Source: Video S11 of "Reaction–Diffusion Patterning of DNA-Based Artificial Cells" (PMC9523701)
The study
The authors build membraneless artificial cells from synthetic DNA. Cholesterol-bearing four-way DNA junctions self-assemble into porous, roughly spherical condensates 10–40 µm across. The study tests how DNA strands of different lengths, added to the solution, enter the condensates and bind there. There are no living cells.

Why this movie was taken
It is the large-field view of the single-strand case. Condensates carry uniformly distributed base strands (binding sites), with no patterning strand attached at the start. One short patterning strand, p1 (16 nt, labelled with Alexa 594, red), is added in excess over the binding sites. Red reports p1; strand still free in solution is too dilute to be seen. Confocal fluorescence, single panel, many condensates. 23 frames; printed clock from 2 min 25 s to 32 min 11 s, probably counted from exposure to p1; about 80 s per frame if evenly spaced. Scale bar 20 µm.

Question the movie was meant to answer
How does the distribution of p1 signal within the condensates change over time, if at all, and does it depend on condensate size?

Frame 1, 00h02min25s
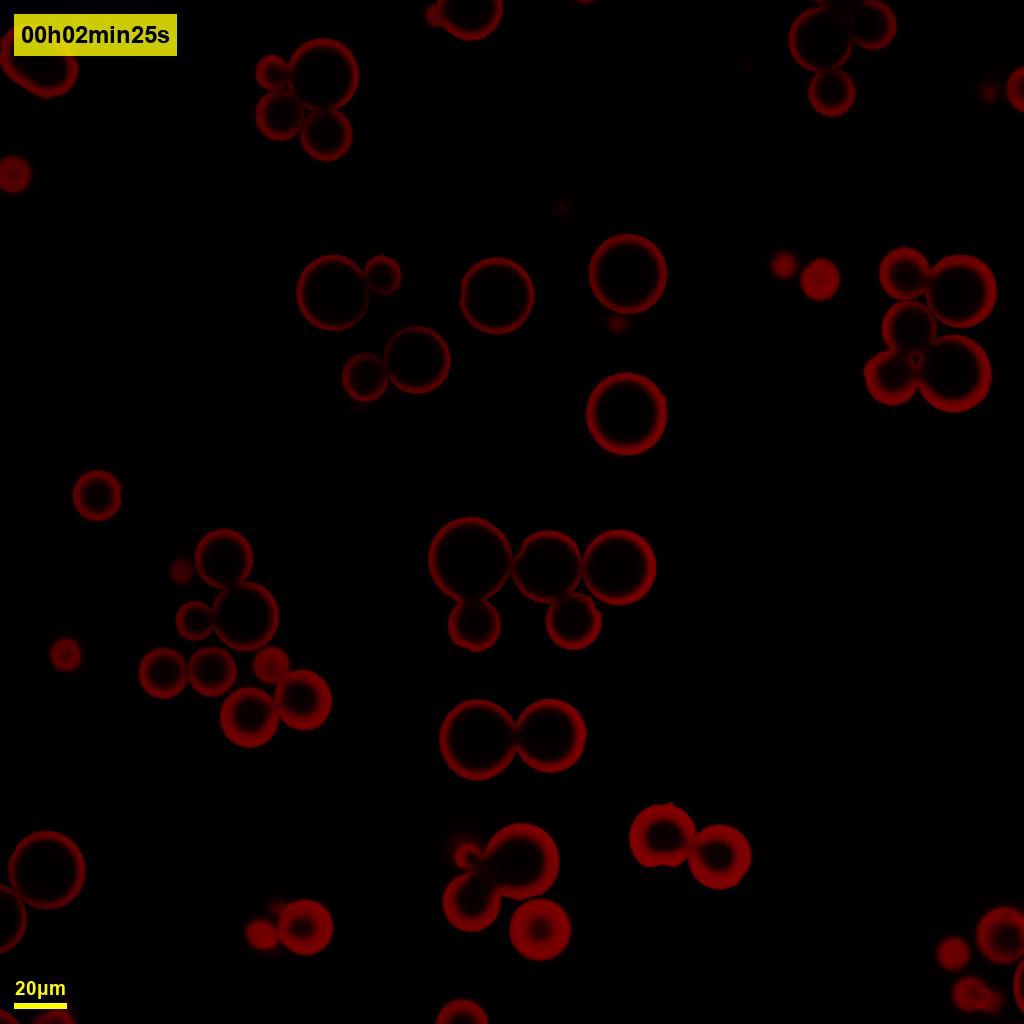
These artificial cells are porous condensates of cholesterol-bearing DNA junctions, with no membrane to gate entry. Base strands throughout each network offer binding sites for p1, a short labelled strand arriving from solution. A strand this short should pass through the pores, but free sites capture it by base pairing, so p1 probably moves deep only after the sites nearer the surface have filled: a reaction-diffusion front rather than simple diffusion. Because p1 exceeds the sites, the outer layer should not exhaust the supply; the experiment asks how far p1 spreads, how fast, and whether size matters.

At 2 min 25 s most condensates are in early uptake. The larger ones carry p1 in a thin shell around a dark core, which holds little p1 although its sites were distributed uniformly. Several smaller ones are labelled almost to the centre, as expected from a shorter path, although an optical section through the cap of a larger sphere would also look filled. Size is not the whole story: some similar-sized condensates have much thicker shells, perhaps from uneven p1 delivery or off-centre sections. Where neighbours adhere, the shell is faint or interrupted at several contacts, suggesting that p1 enters mainly through surfaces open to solution.

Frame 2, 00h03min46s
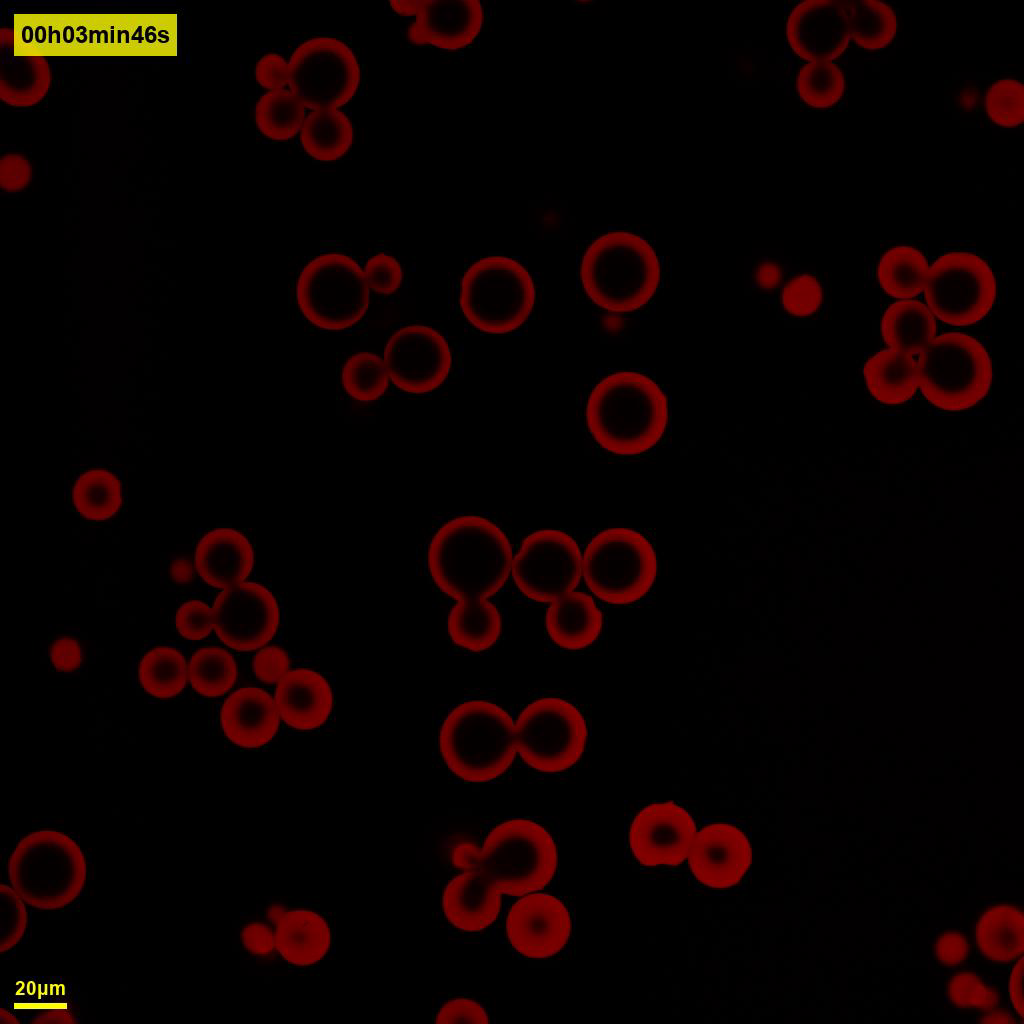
P1 is advancing inward through the condensates, as expected if strands pass the filled outer sites and bind the next free ones. Over these 80 seconds the labelled shells thicken at the expense of the dark cores, while the condensates' outer diameters stay essentially the same. The thinnest, dimmest shells also brighten, whereas the broad outer zones that were already well labelled and the filled small condensates brighten little. This fits local site saturation, with new p1 accumulating mainly deeper in. The inner edge is graded, so the front probably has some width, though optical blur adds to it.

Size matters through path length: several smaller condensates retain only a faint central shadow, while large ones keep wide unlabelled cores. The adhering pair that was ahead for its size is still ahead, which fits earlier or stronger p1 supply, though off-centre sections remain possible. Label is still thinner at several contacts, supporting entry from solution-facing surfaces. Some loose condensates have drifted, so their changes are less reliable.

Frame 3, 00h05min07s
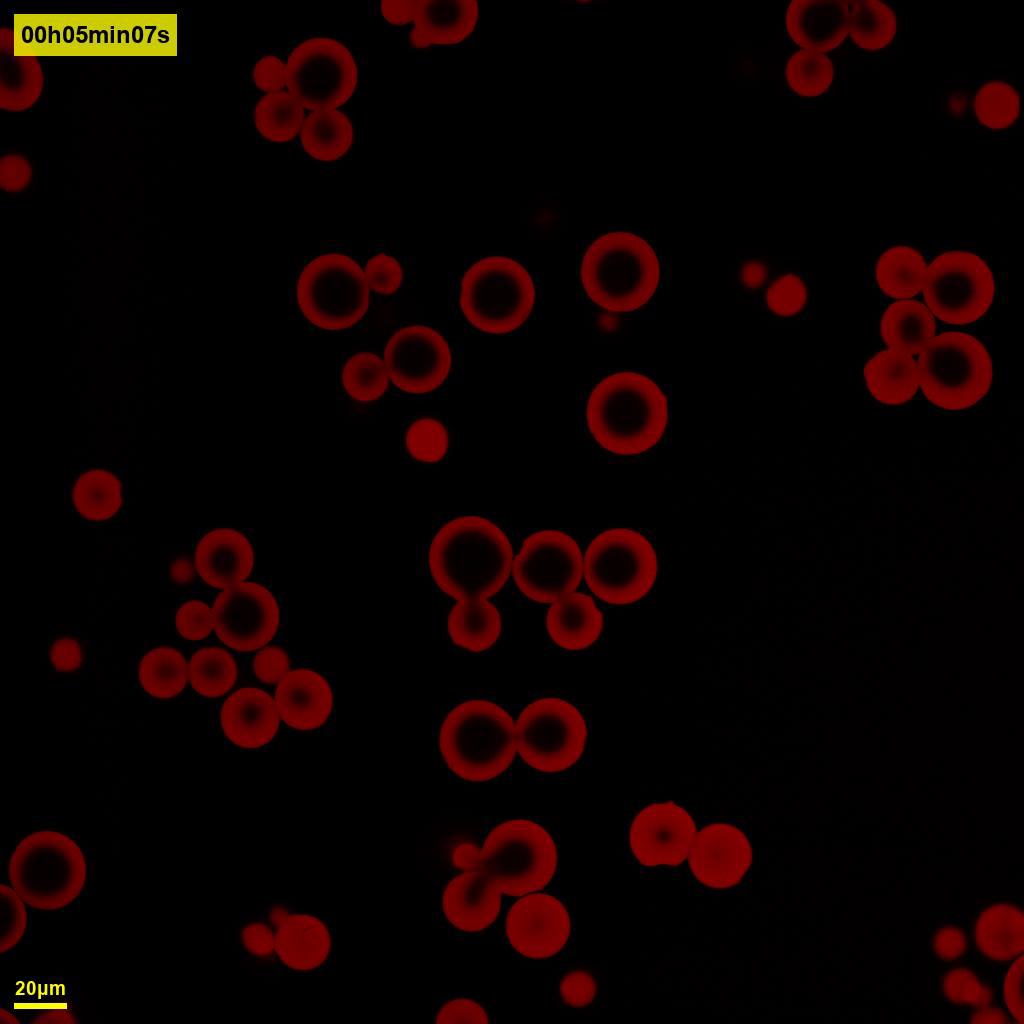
Base pairing continues to hold p1 at an inward-moving front, and the first cores are now closing. In one member of the well-advanced adhering pair, and in the condensate touching the lower cluster, the dark centre has almost vanished; the pair's other member keeps only a small spot. Their outer zones barely brighten as this happens, consistent with saturated sites passing p1 inward. A shrinking core also holds few remaining sites, so the last stage needs little p1.

The largest condensates still have broad unlabelled cores, with shells thickened by roughly 1–2 µm, so path length continues to set who finishes first. Contacts now shape the cores too: the isolated large condensate has a nearly concentric core, whereas in the central row and its attached smaller condensates the cores lie or taper toward neighbours, where p1 presumably arrives late. The two newly visible small condensates probably drifted in already filled, so they say nothing about uptake rate.

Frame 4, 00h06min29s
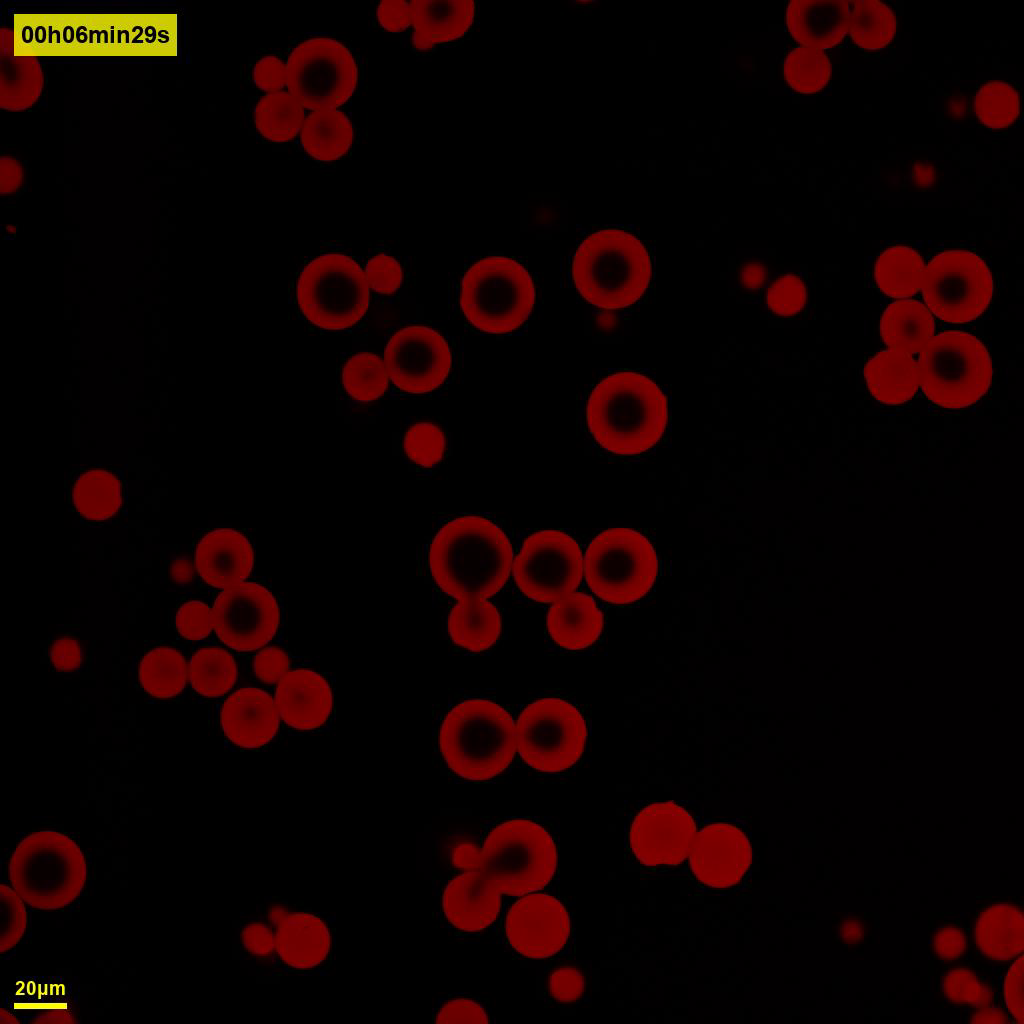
P1 is finishing the smaller condensates while its front keeps moving through the large ones. The last spot in the well-advanced pair has filled, as has the faint centre of the stationary, isolated small condensate beyond the left-hand cluster, so these networks now look evenly labelled. Filled interiors level off near the brightness of the surrounding shells, as expected if available base strands, not p1 supply, set the final signal.

In the large condensates, cores shrink by roughly 1–2 µm in radius, about the same step as in the previous 80 seconds, but their centres stay dark. Unhindered diffusion should raise the centre signal early; this delay instead supports capture at a moving front. In small condensates the last core fades to a diffuse shadow, probably because it is now no wider than the front, with optical blur adding to it.

Contacts still delay filling: the residual shadows in the condensates hanging from the central row lie about 2.5 µm off centre toward their larger neighbours, and in the lower cluster a dim zone spans a contact, consistent with p1 arriving last where solution access is blocked.

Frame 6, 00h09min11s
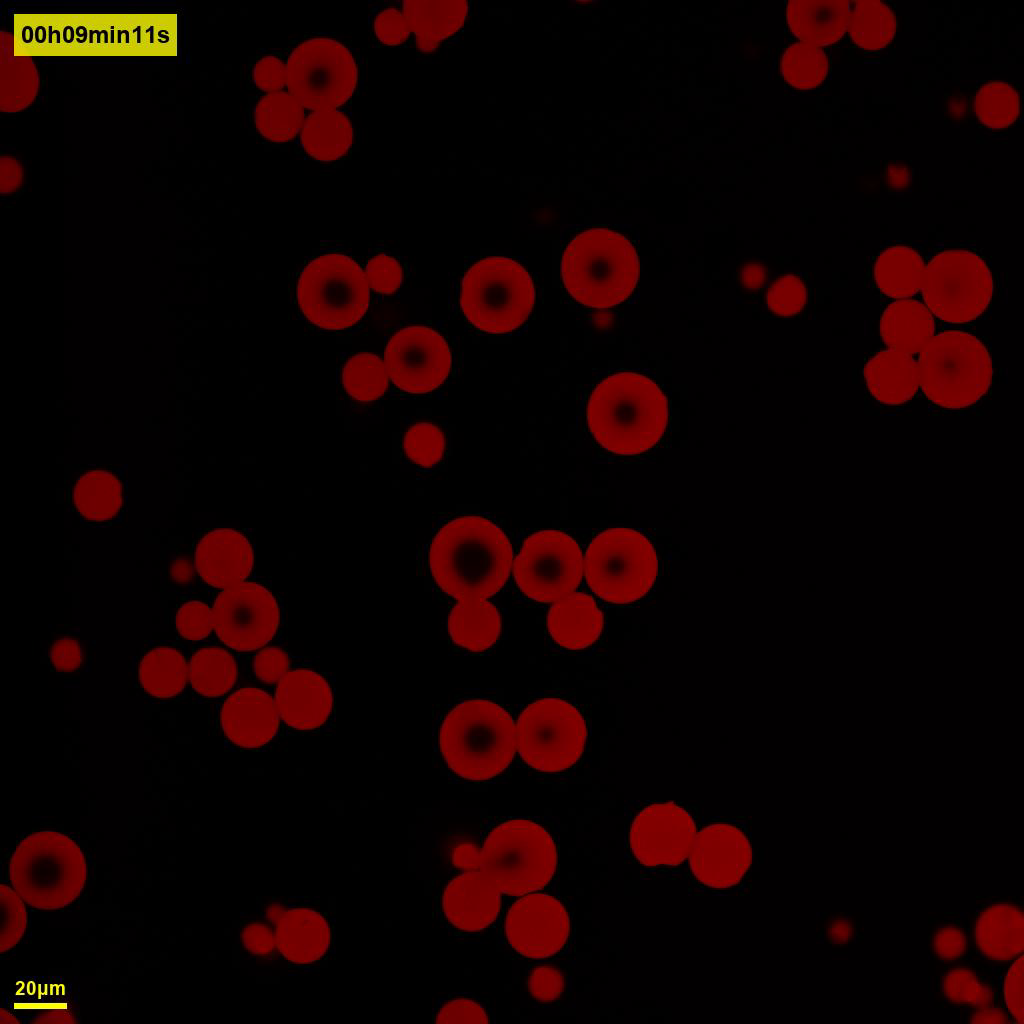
P1 is now closing cores in larger condensates while their labelled outer zones brighten by only a few per cent, so its supply still seems to pass nearly saturated sites to reach free base strands deeper in. Large cores lose roughly 2–4 µm of radius over these 160 seconds, the widest ones least and the narrower ones most. In the two large members of the right-hand cluster, distinct cores fade to faint central shadows. Faster final closure fits a spherical front, because each inward step leaves fewer sites to fill, and in another DNA condensate a binding front also sped up as it converged on the centre (PMC12373509); blur and front width may help erase the last contrast.

Size alone does not set the timing: these two are nearly filled, while similar-sized and even slightly smaller condensates elsewhere keep dark centres. Uneven p1 delivery or section height could explain this. The largest central-row member keeps the widest core, skewed toward its attached smaller neighbour, which has itself evened out. The lower cluster retains an elongated shadow pointing toward its contacts, supporting delayed filling where solution access is blocked.

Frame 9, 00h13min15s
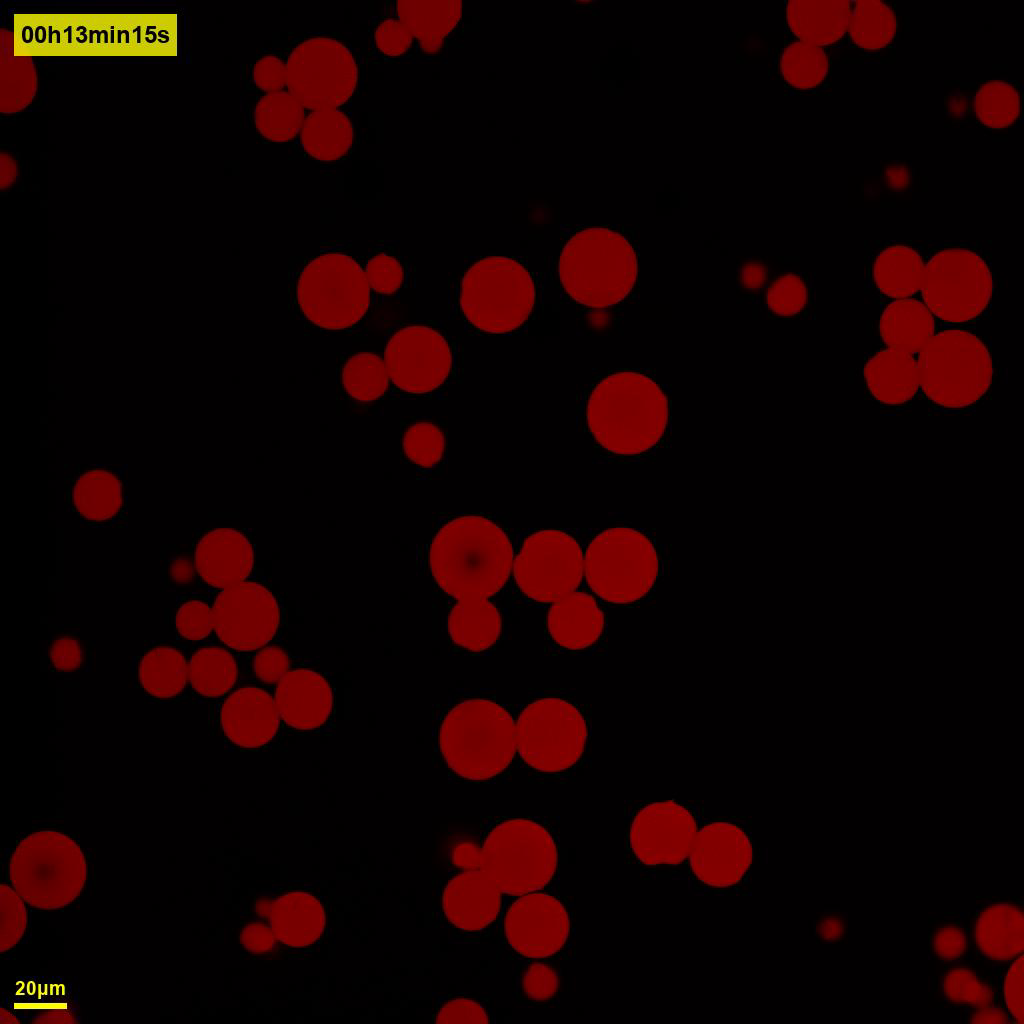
P1 has now reached almost every accessible base strand: most large condensates have lost their dark cores and look evenly labelled, and their outer diameters have not changed. Interiors level off close to shell brightness in small and large condensates alike, as expected if a uniform density of binding sites sets the endpoint. Size therefore seems to change the time to fill, not the final pattern.

The largest central-row condensate is the clear laggard. Its broad core shrank steadily to a small, faint central spot, where some base strands probably remain unpaired. Fainter shadows persist in the large condensate near the lower left edge and in the left member of the pair below the row.

Diameter does not fully set the order. Isolated condensates of similar or larger size finished ahead of these three, all of which touch neighbours. Blocked or shared p1 supply could explain this, but the right-hand cluster filled early despite its contacts, so delivery probably also varies across the field.

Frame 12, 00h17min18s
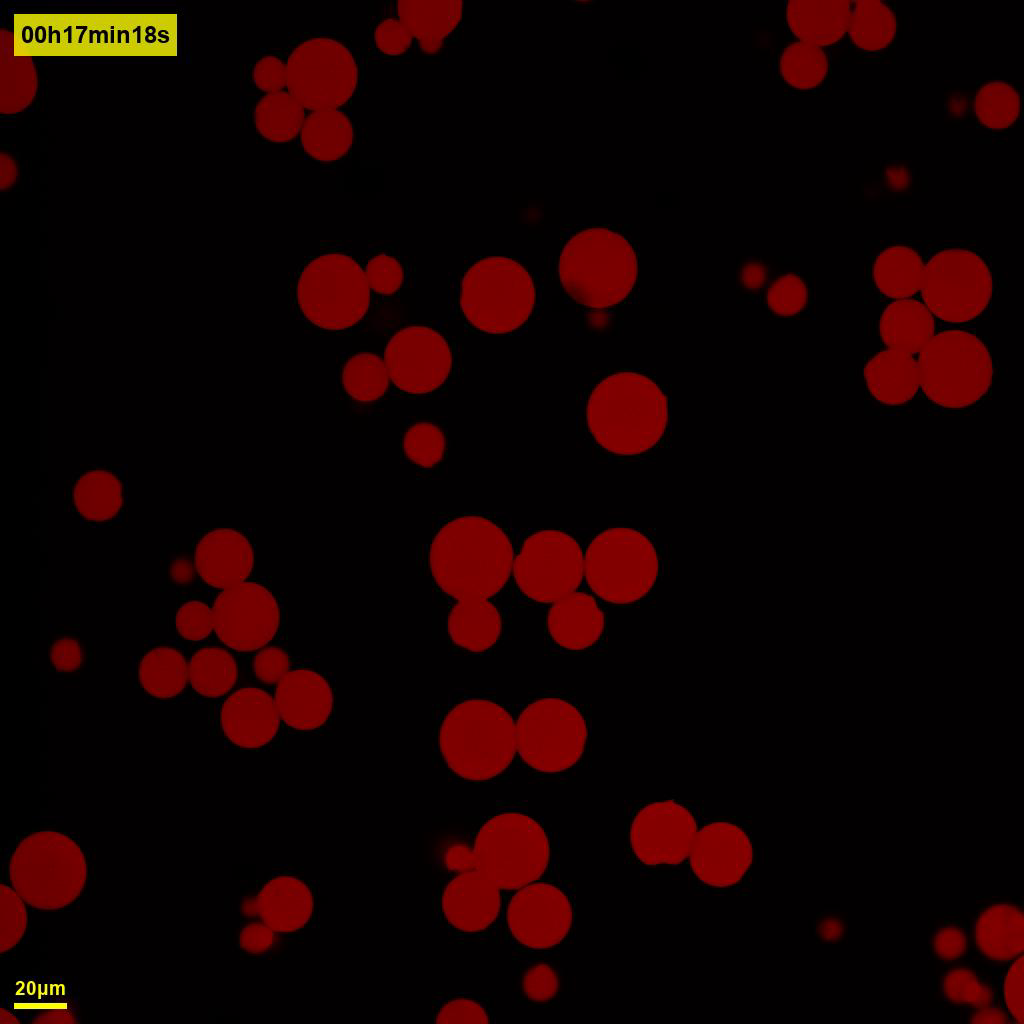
P1 has filled the last laggards, so base strands now appear occupied throughout nearly every condensate in view. The largest central-row condensate lost most of its dark centre within about 80 seconds and was even soon after. That speed fits the closure of a small spherical remnant holding few free sites. The fainter shadows in the condensate near the lower left edge and in the left member of the pair below the row also faded, the former a little later. Contact therefore seems to have delayed p1 rather than excluded it.

Already filled condensates barely brighten although p1 was added in excess, which supports binding-site saturation. Large and small condensates end with the same flat profile and unchanged diameters.

In the lower cluster, the largest condensate and its right-hand neighbour start to move together, about 4 µm each, while the condensate below them stays put. The networks keep their outlines and labelling as they rearrange, so the move is probably driven by flow or settling rather than by p1. The new dim patch at one large condensate's edge, beside its small neighbour, is too abrupt and peripheral for an unfilled core; something out of focus probably shades it.

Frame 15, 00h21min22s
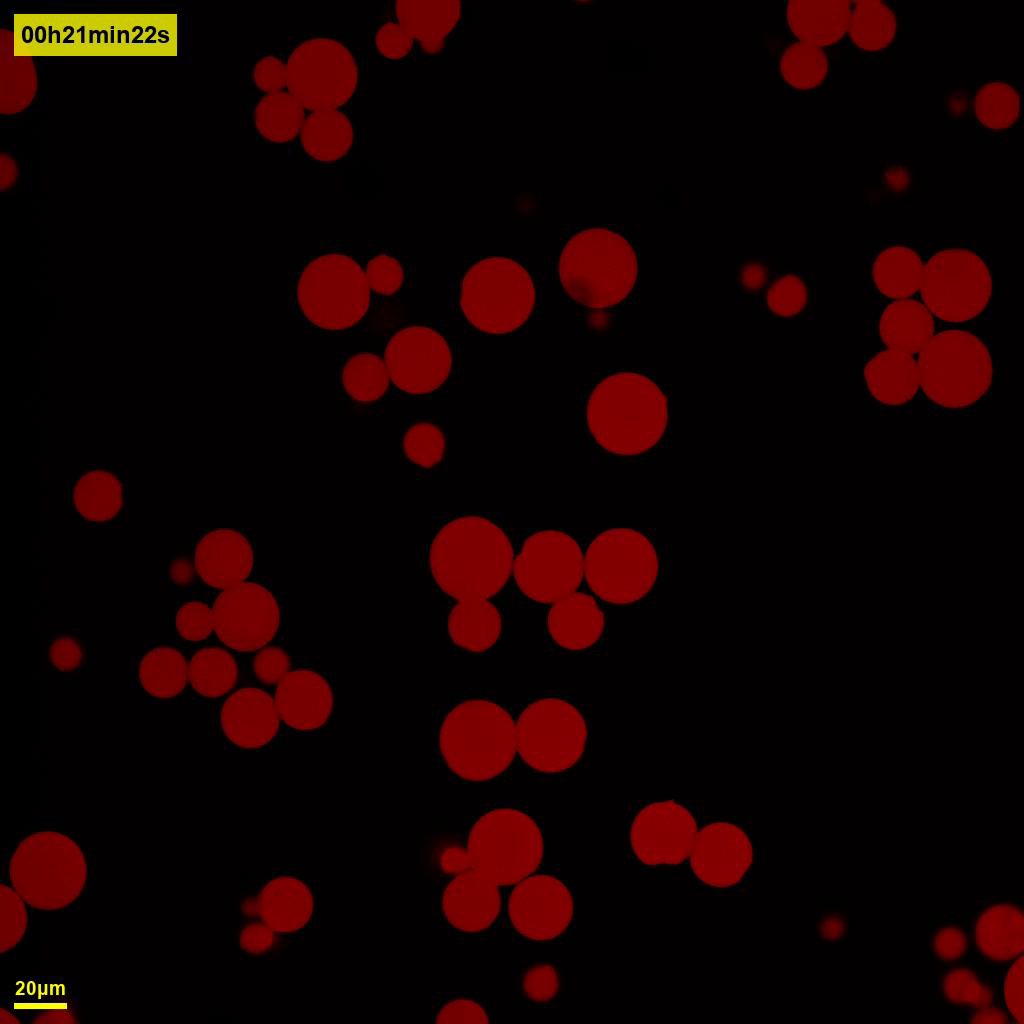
The artificial cells have reached a stable, filled state: p1 stays evenly distributed, with no new shell or core in large or small condensates over these four minutes. Average brightness changes by less than 1%, although late fillers such as the condensate near the lower left edge still gain 2–3%, probably as their last free sites pair. With p1 still in excess, this plateau fits occupancy of nearly all accessible base strands, and nothing in this experiment competes to displace p1. A flat signal does not mean that p1 is immobile, because bound strands could swap with identical ones unseen.

The networks also keep their outlines at contacts, with no sign of merging. In the lower cluster, the largest condensate and its right-hand neighbour move a further 2–3 µm, still close together, as if pivoting on the cluster's adhesive contacts. Gentle flow or settling probably drives this, and labelling stays even throughout.

The dim edge patch beside the small neighbour persists while all else is full. This fits shading by something out of focus, though a local region with few usable sites cannot be excluded.

